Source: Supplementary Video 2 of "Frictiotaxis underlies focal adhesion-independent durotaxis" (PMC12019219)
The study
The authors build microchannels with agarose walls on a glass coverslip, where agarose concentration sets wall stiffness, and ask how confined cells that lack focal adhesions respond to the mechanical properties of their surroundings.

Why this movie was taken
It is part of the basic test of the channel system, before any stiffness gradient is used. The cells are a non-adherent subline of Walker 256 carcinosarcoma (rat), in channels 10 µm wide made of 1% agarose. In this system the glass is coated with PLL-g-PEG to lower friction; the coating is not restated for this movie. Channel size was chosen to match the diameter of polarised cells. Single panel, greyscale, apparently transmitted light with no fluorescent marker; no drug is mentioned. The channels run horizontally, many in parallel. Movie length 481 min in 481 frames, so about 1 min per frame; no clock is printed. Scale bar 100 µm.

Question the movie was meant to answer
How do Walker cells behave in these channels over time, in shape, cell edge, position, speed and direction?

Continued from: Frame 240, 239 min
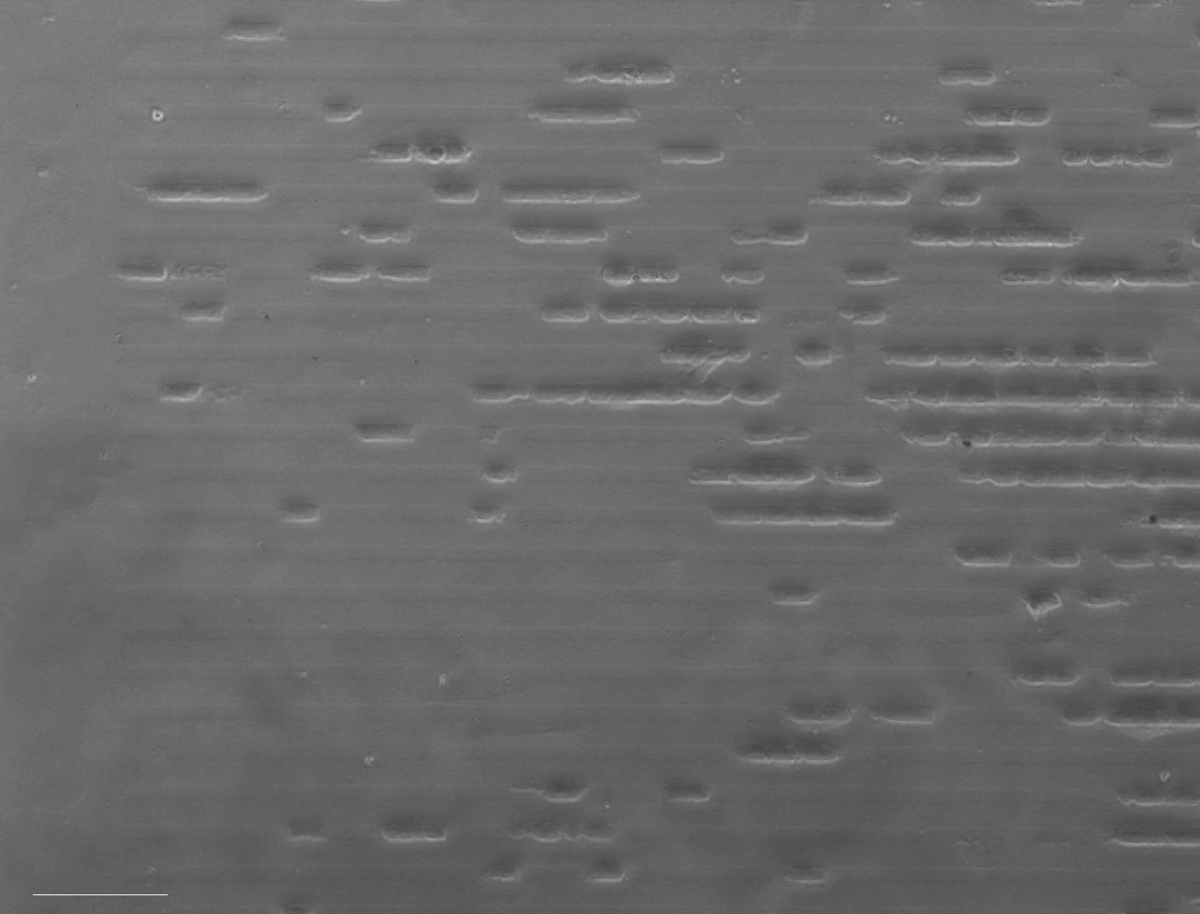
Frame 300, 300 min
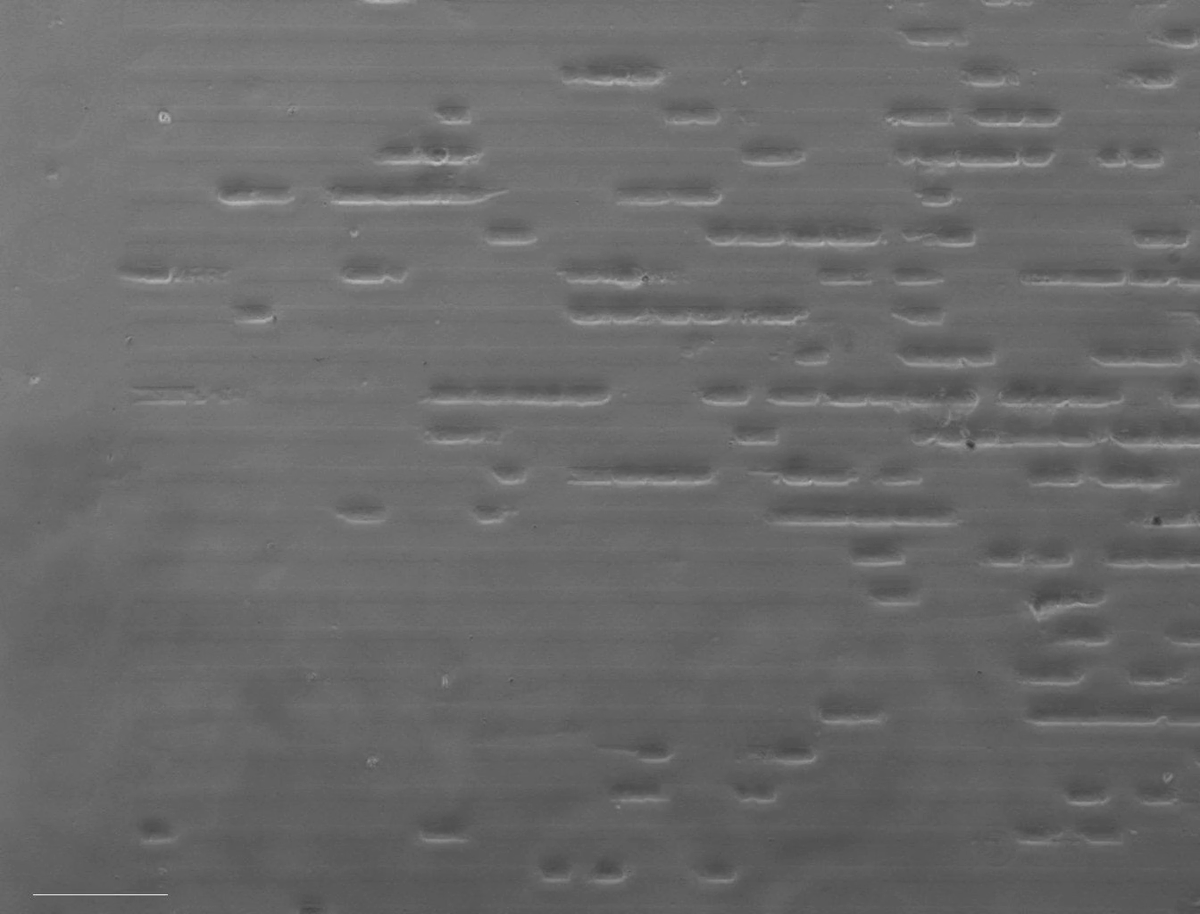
Polarity in this uniform channel ranges from very stable to freely reset. The topmost cell, having turned at the channel end, runs right for about 500 µm at a nearly constant 8.5 µm/min, as self-sustaining cortical flow would allow. Others shuttle over shorter stretches. In the left half, a cell returns to the same stationary neighbour for a third time, touches it by 262 min, rebounds left, then turns again in open channel near 290 min. The cell freed upward across its wall runs left until about 275 min and also turns back. In the lower middle, a lone leftward cell stretches and thins around 254–260 min, then returns right at about 5 µm/min; competing fronts may have pulled on it.

Near the bottom left, an almost stationary cell starts left after 280 min at about 5 µm/min, so parking need not mean failing health. At the left end, the cell that had changed channel, and had since shuttled between the end and a remnant, fades at about 257 min, probably lysing; recent motility does not guarantee survival.

The train below the upper-middle bridge packs and bulges by 270 min, then disperses both ways. The bridge thins as the group above drifts right and is gone by 290 min; whether a cell crossed is unclear.

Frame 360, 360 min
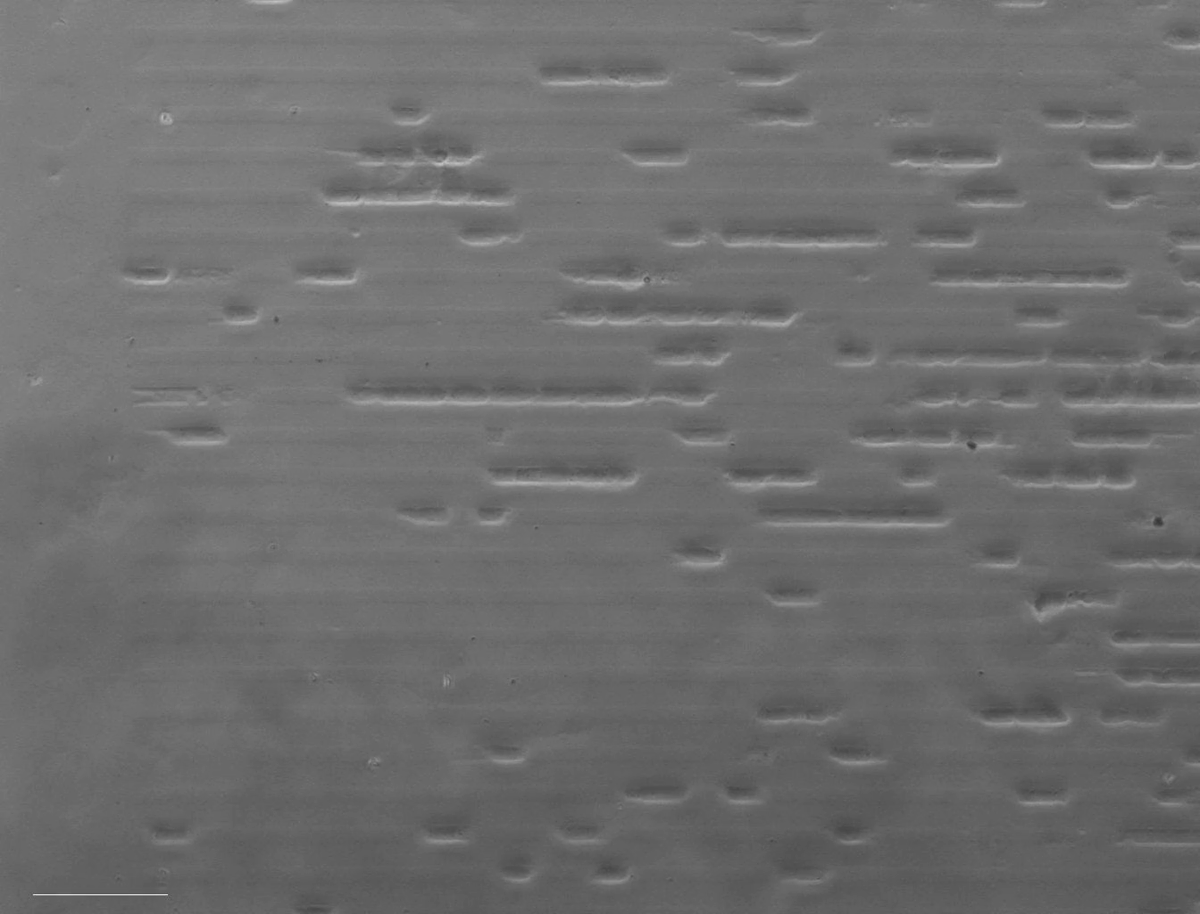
Cells can also rebound mutually from a collision. In the upper left, two cells close at about 5–6 µm/min each, press into a capsule of roughly 57 µm by 320 min, then separate. The left one retreats leftward, sustaining about 6 µm/min, while the right one withdraws right and stalls near 350 min. At the right, the topmost runner meets another cell by 316 min and is again sent back, leaving by 334 min at about 9 µm/min. These cells have probably reset their cortical polarity, as in contact inhibition of locomotion in other cells.

Just below the upper-left pair, a train gains a cell at each end and shortens from roughly 220 to 140 µm, while an irregular fan spans the wall above. The group in that upper channel lengthens from about 80 to 110 µm between 336 and 360 min although no cell joins it along the channel, so material is probably crossing under pressure.

Crowding need not eject cells, though. The mid-left train compresses from about 137 to 90 µm by 320 min, bulging, then lengthens and drifts left. A group leaves the large right-hand train at about 6 µm/min and joins it, giving a row of about 270 µm. In the next channel, a slow cell accelerates leftward to about 4 µm/min, leaving a remnant behind.

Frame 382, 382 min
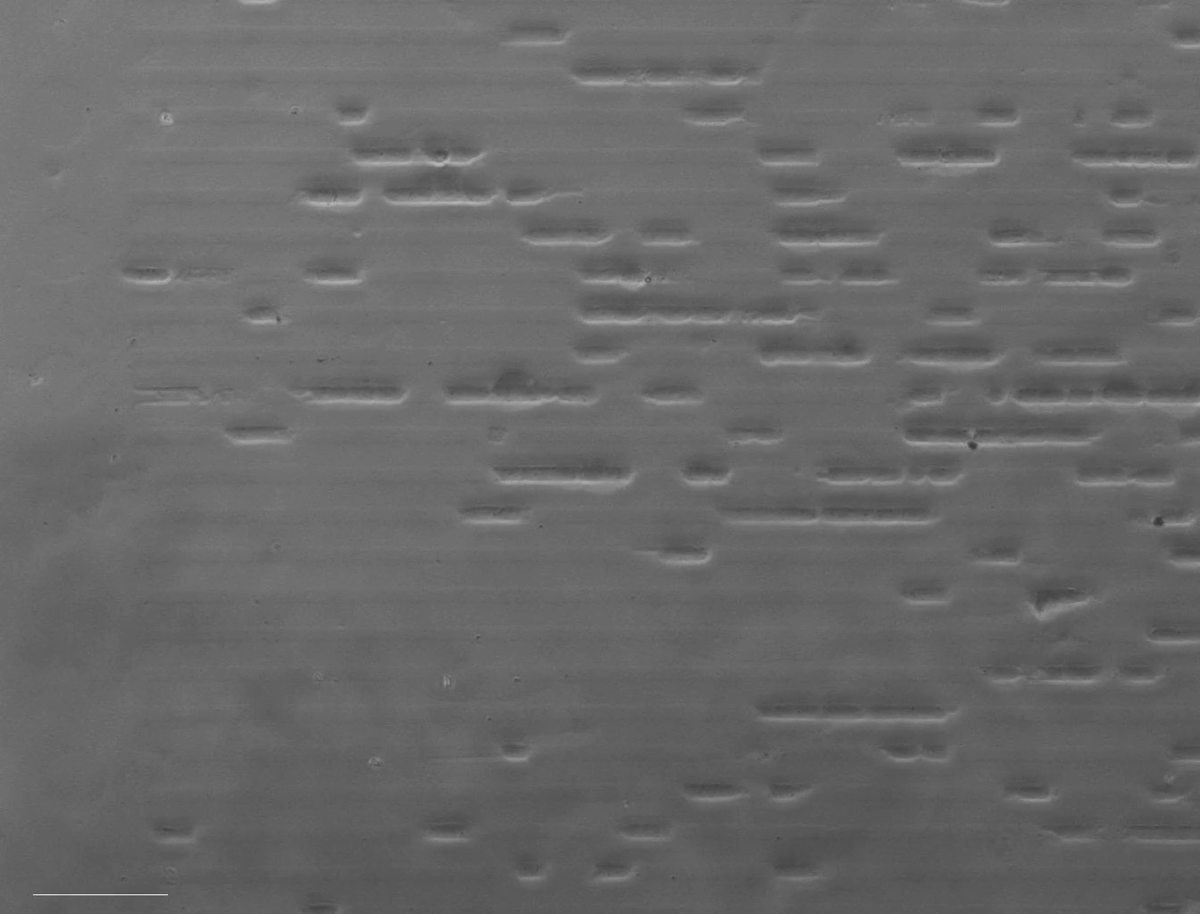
Crowding is now mostly relieved along the channels. The train linked to its upper neighbour in the upper left spreads from about 140 to 210 µm and separates into three parts. The irregular fan across the wall is largely gone, but the group above remains longer, at about 105 µm, than its 80 µm before the fan formed. A completed crossing is therefore more likely than simple withdrawal. The mid-left row of about 270 µm also breaks up. Its left group moves away, but a middle group bulges sideways from 371 min, so breaking up does not relieve pressure everywhere.

Near the bottom, a group runs left at about 6 µm/min into a stationary pair. The joined train then shortens from roughly 180 to 145 µm, almost entirely at its right end and without an obvious bulge, as expected if rear cells keep pushing against a blocked front.

Near the top, a cell leaves its train leftward, stalls by 371 min, then reverses in open channel and rejoins it, another probable spontaneous polarity flip. The topmost cell stays persistent, running left at about 8–9 µm/min.

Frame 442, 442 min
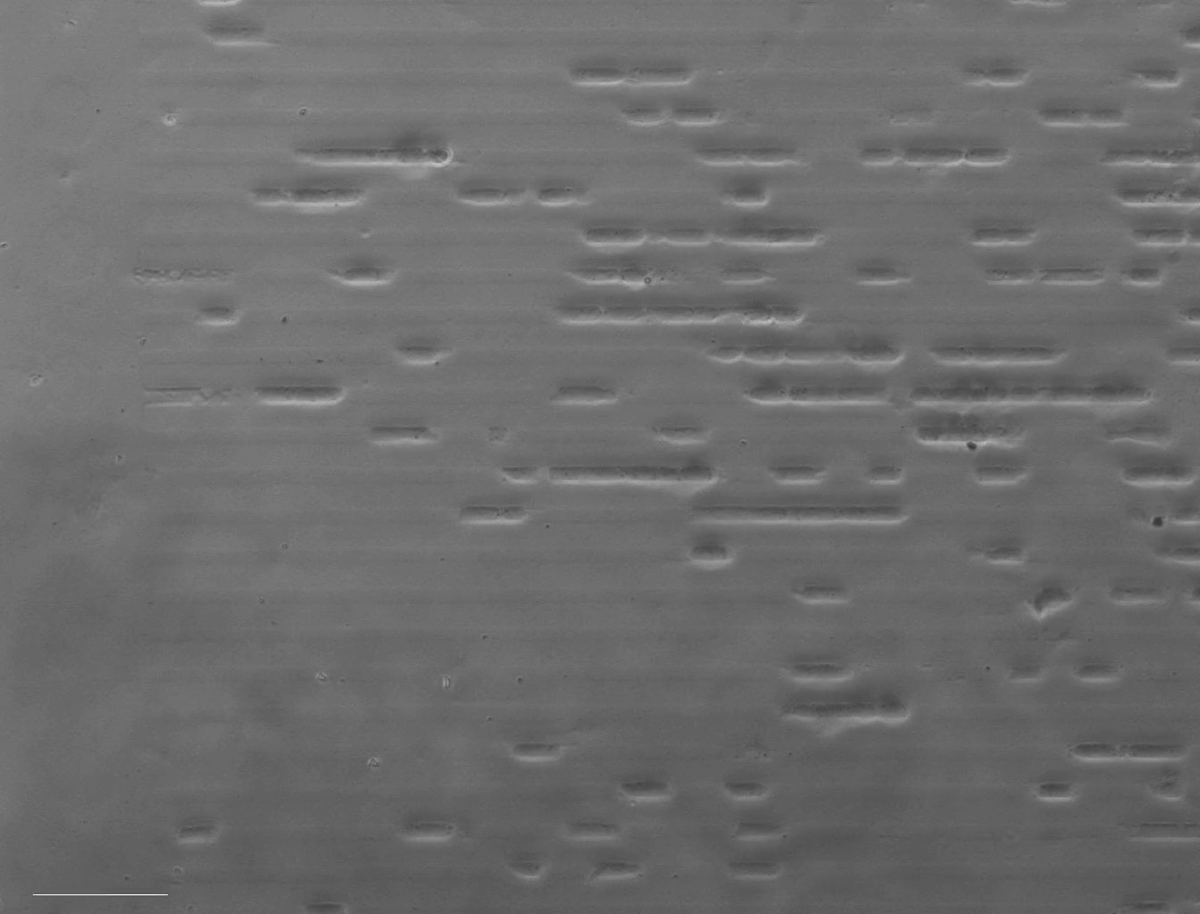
Crowding is again pressing cells toward neighbouring channels. The train near the bottom, earlier shortened without a bulge, packs from about 147 to 87 µm by 412 min and fans across its lower wall only from about 402 min, so squeezing probably needs compression beyond some level; no cell appears below. In the upper left, a train shortens from about 135 to 96 µm and fans likewise. A cell leaves rightward by 426 min, and the fan is almost gone by 442 min with no new cell below, suggesting withdrawal once pressure eased. The group above that train gives up a cell in each direction by 408 min yet stays about 110 µm long, against 80 µm before its fan, so cells had probably crossed into it earlier.

Channel ends still reset polarity. The topmost runner travels left at about 8 µm/min, rounds up there by 430 min and returns right at similar speed. In the left half, another cell runs right at about 7.5 µm/min, stalls beside a remnant, then turns back, so a passive obstacle may also trigger reversal.

At the left end, one more cell beside a remnant turns granular by 412 min, probably by lysis.

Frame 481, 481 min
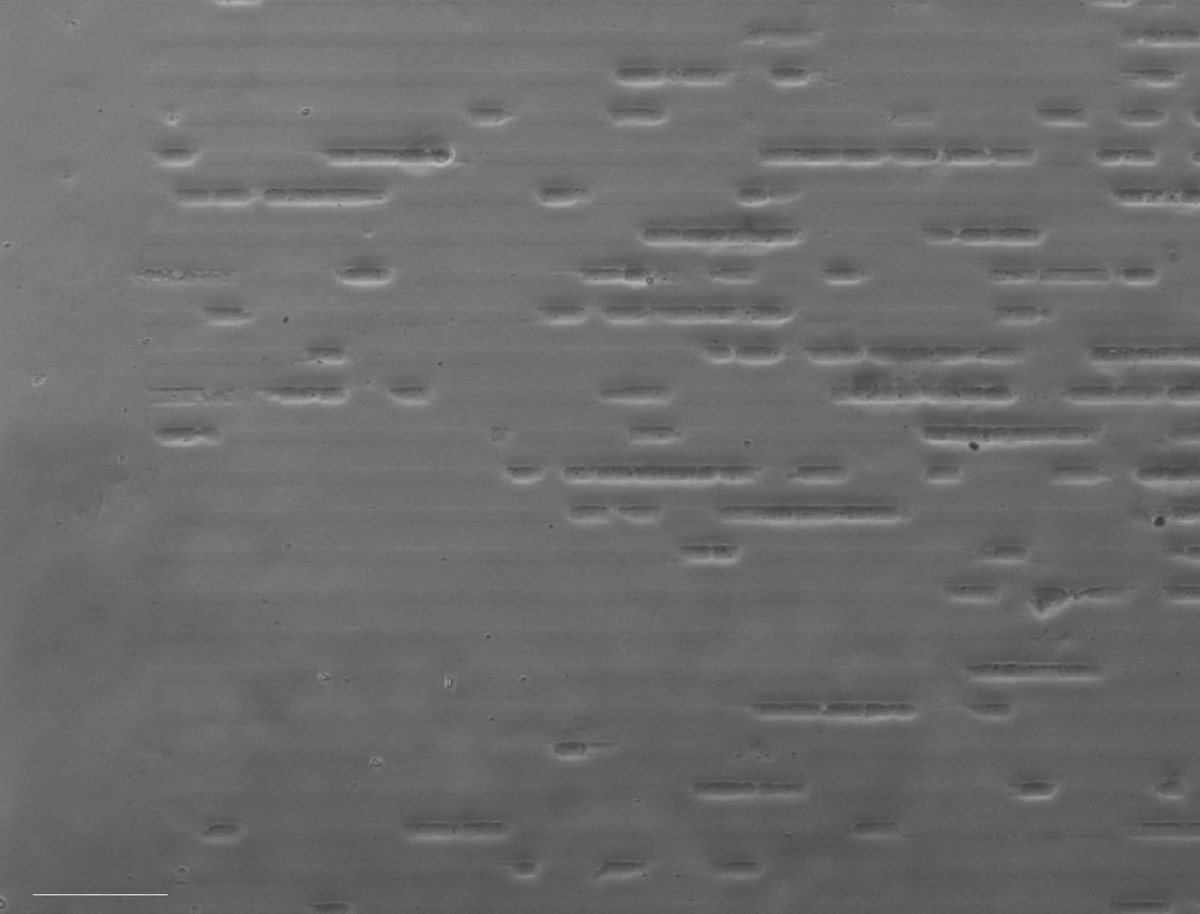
Crowding near the bottom has eased without a wall crossing. The packed train lengthens from about 90 to 120 µm, its fan disappears between 455 and 461 min with no new cell below, and its right-hand cell then leaves, supporting withdrawal as pressure eases. In the crowded right-hand trains, one spreads from about 80 to 130 µm while the train above shortens and swells, so compression is still being rebuilt; transfer between them is possible.

Polarity stays persistent but resettable. The topmost runner travels right for about 400 µm at a steady 10 µm/min. In the upper left, a cell presses into a neighbour by 449 min, rebounds and joins a train to its left. Two leftward runners at 7–8 µm/min stall at the left channel ends without reversing yet.

Right of centre, a stationary, rounded cell lengthens from about 31 to 44 µm and shows two equal halves by 481 min, with no cell seen joining. Division is likely, although a compressed pair relaxing could look similar.

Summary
Walker cells confined in uniform 1% agarose channels polarise and migrate without any stiffness gradient. Earlier work attributes such movement to rearward cortical flow acting through weak, nonspecific friction, with stresses below 1 Pa (PMC12533206); neither cortex nor force is visible here. At 0 min the cells are smooth capsules. By 24 min many move at about 3 µm/min, some in opposite directions within one channel, and by 85 min one sustains about 9.5 µm/min for 320 µm. Polarity is stable but resettable, so lone cells often shuttle back and forth. The topmost cell crosses most of the field repeatedly, rebounding from other cells at the right (112–134 and 316–334 min) and turning at the left channel end (222 and 430 min). Others reverse in open channel (126–130 and 290 min) or after collisions (103 and 320 min). Contacts are brief, so trains assemble, travel and split throughout. Opposing migration packs some trains until cells bulge across walls, with transfers completed by 127, 187, 223 and 239 min and probably more between 336 and 408 min; other fans are withdrawn (442 and 461 min). Some cells stay parked for long periods, and a few near the left end turn granular, probably by lysis (58, 176, 257 and 412 min).

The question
The movie answers the question partly. Shape, position, speed and direction are clear: cells remain channel-filling capsules about 25–50 µm long, often with a blunt front and tapered rear (51 and 146 min), and move either way at roughly 2–11 µm/min or stay parked. The topmost cell shows persistence best, running right for about 500 µm at 8.5 µm/min (239–300 min) and still moving steadily in the last interval, although it has turned round four times. Edge behaviour is partly answered. Thin extensions, filling and tail retraction are visible (162–187 min), and in several closely followed reversals a rounded lobe swells from the former rear and the body passes through a constriction within a few minutes (84, 126–130 and 225–231 min). This looks like a bleb, but it cannot be distinguished from an actin-rich protrusion here. Mechanism, wall deformation and the effect of stiffness are not tested.

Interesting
First, crowding drives cells across walls. Trains shorten or bulge first, and four clear transfers follow (116–130, 153–187, 202–223 and 223–239 min). Compression by opposing motors could force cells under the agarose; I am fairly confident of the link, less of the route. Confocal sections, wall-embedded beads and myosin inhibition would test it.

Second, collisions have several outcomes: stopping, rebound (103–134 and 320–350 min) or a shared direction (179–213 min). Once, thin processes touching across a gap of nearly 30 µm precede retreat (102 min), so full compression may not be needed. Contact or pressure may reset cortical polarity. The outcomes are clear, the cause uncertain. Imaging labelled myosin during collisions, and replacing one partner with a passive bead, would separate signalling from blockage.

Third, runners stall or reverse at channel ends (85, 222 and 430 min). A pair that slid out rounded up before each cell entered a channel again (118–140 min), which argues against a solid barrier there. Losing two-sided friction could collapse cortical flow, although local chemistry remains possible; confidence is moderate. Cells also turn beside remnants or a small fixed particle (85, 171, 237 and 412 min). Channels with widened, closed or gradually tapered ends, combined with cortical imaging, would distinguish these.

